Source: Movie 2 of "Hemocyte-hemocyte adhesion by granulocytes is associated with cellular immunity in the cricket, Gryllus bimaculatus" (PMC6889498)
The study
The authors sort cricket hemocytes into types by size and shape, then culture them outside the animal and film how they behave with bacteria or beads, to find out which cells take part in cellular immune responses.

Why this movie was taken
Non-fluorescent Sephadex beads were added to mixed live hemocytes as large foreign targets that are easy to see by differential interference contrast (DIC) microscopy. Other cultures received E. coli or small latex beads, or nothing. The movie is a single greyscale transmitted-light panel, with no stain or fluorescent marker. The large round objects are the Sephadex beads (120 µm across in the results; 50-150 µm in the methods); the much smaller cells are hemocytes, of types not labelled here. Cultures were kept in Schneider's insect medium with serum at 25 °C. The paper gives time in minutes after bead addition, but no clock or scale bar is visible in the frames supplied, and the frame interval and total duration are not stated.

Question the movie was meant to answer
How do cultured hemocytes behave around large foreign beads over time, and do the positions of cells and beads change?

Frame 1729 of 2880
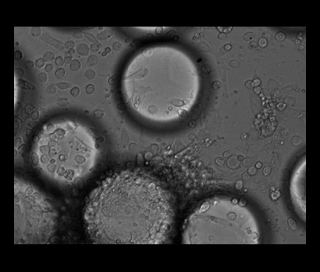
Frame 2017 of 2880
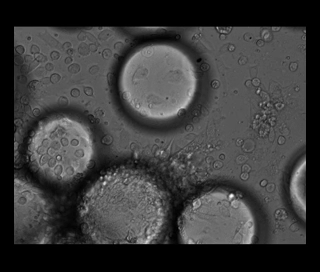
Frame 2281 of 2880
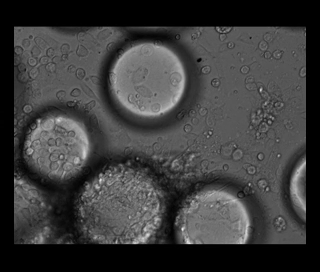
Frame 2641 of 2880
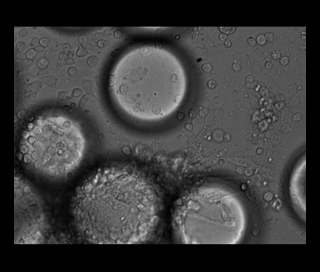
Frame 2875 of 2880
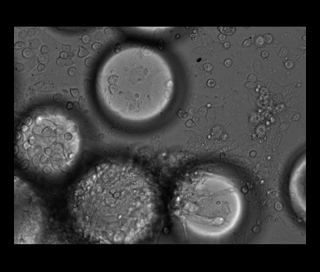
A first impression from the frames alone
Only the lower-right bead's bright disc shrinks at the end, with the upper bead as a focus control. Seen: the lower-right bead's bright disc narrows by more than a tenth and its dark margin widens while it climbs toward the flank mass, mostly in the last 100 or so frames. The nearby upper bead keeps about the same disc width, so a global focus change does not explain it. Inference: hemocytes may be lifting the bead or thickening a coat around its flanks. If lifted, the pull has a vertical component and the capsule is becoming three-dimensional. The smaller bead's disc also narrows more slowly late in the movie.

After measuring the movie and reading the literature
Blood cells may hoist a giant bead
In one culture, as cricket blood cells gathered a bead much larger than themselves into a clump, its bright centre shrank and its shadow widened while a free neighbour and the background stayed nearly the same, as would happen if that bead were rising off the dish, though height itself was never measured.

The test that would decide this, bead height, cannot be run on this movie: there is no z-stack, side view or calibration. What follows is one clear bead in one culture.

Cricket hemocytes were filmed gathering large Sephadex beads. The first reader saw the lower-right bead's bright disc shrink at the end while the upper bead's did not, and suggested lifting or coating.

The optical change is real. In frames 2641-2871 it is clear in 1 of 4 measurable beads. That bead, SP4, loses about 6% of disc radius, less than the tenth claimed. Its right-hand margin widens from 21.8 to 25.2 px and its rim brightens from 189 to 213. SP5's margin stays at 16.2 px, the right-edge bead's at 10, and substrate sharpness is flat, so global focus is excluded for that interval.

'Only' and 'at the end' fail over the whole movie. SP4 separates from SP5 by about frames 2000-2200, and SP1 lost 14% of its radius mostly at 1200-1700, so 2 of 4 beads change lastingly. SP5 itself drifts by 3.9%.

Why? A gel sphere is a weak lens. If the focal plane lies at the dish below it, raising it shrinks the disc; an assumed index gives very roughly 13 um. SP4's widened margin is smooth, with sharp cells visible within it, and its outer edge does not shrink. The coated bead SP2 has little rim contrast, rim/centre 0.89-1.08 from frame 721, opposite to SP4. These favour a rise over a coat or shrinkage: about 60-65%.

Several measurements weaken it. Once trends are removed, margin and position changes are only weakly linked (rho -0.36, p 0.11; rim -0.53, p 0.014). In 2281-2641 margin did not follow position. SP1 moved 13.7 px early with no disc change, then shrank while barely moving. SP5, outside the cluster, lost 1.7% during a move. An index change or compression of SP4 alone remains possible, and the microscope geometry is unstated.

Seen: SP4's optical change. Inferred: its rise. Untested: that cells hoist it.

The paper reports SP4's sideways incorporation; Fig. 2B-8 and B-9 contain the change but never mention height, disc or shadow. Fig. 3 has no such beads, nor do the other three movies. The nearest opened work is the source paper itself; only a probable vertical component in one bead is left as new. A z-stack of bare and coated beads during gathering would settle it.

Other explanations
1. Cell coat thickening on the flanks (about 12%). For: cells accumulate on SP4's left; SP1 changed while being covered. Against: smooth right margin with cells visible in it; the coated SP2 loses its rim contrast while SP4's rim brightens to 213. Coat thickness was not measured.

2. Bead compression or a change of refractive index (about 10%). For: Sephadex is a gel, and a higher index alone would shrink the disc and brighten the rim in the same ray model. Against: the outer shadow does not shrink and SP5 in the same medium is stable. An index change limited to SP4 is untested.

3. Non-spherical bead rolling in place (about 7%). Untested; strands obscure rotation.

4. Field position or oblique illumination (about 5%). Against: SP5 moved 12.7 px at 2641-2871 with -0.6% radius and SP1 moved 13.7 px at 301-601 with +0.5%; the right-edge bead is constant. For: SP5's 2001-2301 change coincides with a move.

5. Global focus or lamp change (under 3% for 2641-2871). Against: substrate sharpness, SP5 and the right-edge bead are flat. A slow focus drift may explain part of SP5's 3.9% over the movie.

6. Fit error from frame clipping. Explains early radius scatter, not the right-side margin and rim.

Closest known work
Nearest opened: PMC6889498, the source paper. Same: this movie, beads gathered and encapsulated by hemocytes with nets, SP4 joining the cluster, SP5 not. Left as new: only the measured optical change of SP4 (and earlier SP1) and the inference that SP4 rises.

PMC10987482 (opened, searched passages): infers distance from a reference focal plane from brightfield bead images; same principle, no hemocytes or Sephadex.

PMC11140058 (opened, searched passages): same species; states granulocytes encapsulate and nodulate; passages found contain no capsule-bead assay.

PMC10321396 (opened, searched passages): review of nodule formation by granulocyte aggregation; passages found describe no bead lifting.

PMC5668372 (not opened, abstract only): platelets contract clots by pulling fibres; mechanical analogue.

Searches for hemocytes pulling or lifting large beads and for in vitro bead capsules returned no case; the search covers open titles and abstracts only.

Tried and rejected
- First backward tracking lost all beads late, from poor seeds; discarded.
- A halo threshold of 56 grey levels caught an inner shadow step and gave a false late narrowing of SP4's margin; replaced by 50%/80% recovery.
- One RANSAC run gave no output; rerun more cheaply.
- Narrow-arc fits recover SP5's radius to within about 1 px but with SD 0.2-0.8 px, so early SP4 radii are not relied on.
- SP5's transient (about 1760-1900, radius 37.1 to 36.3 and back to 37.0) was considered as a lift calibration and dropped: aggregate sharpness was lower then.
- An earlier statement that SP4's own change began at about 1600 was withdrawn: SP5 rises alike until about 2000.
- SP2 radius fits were erratic (32-46 px) and are not used; only its rim/centre ratio is.

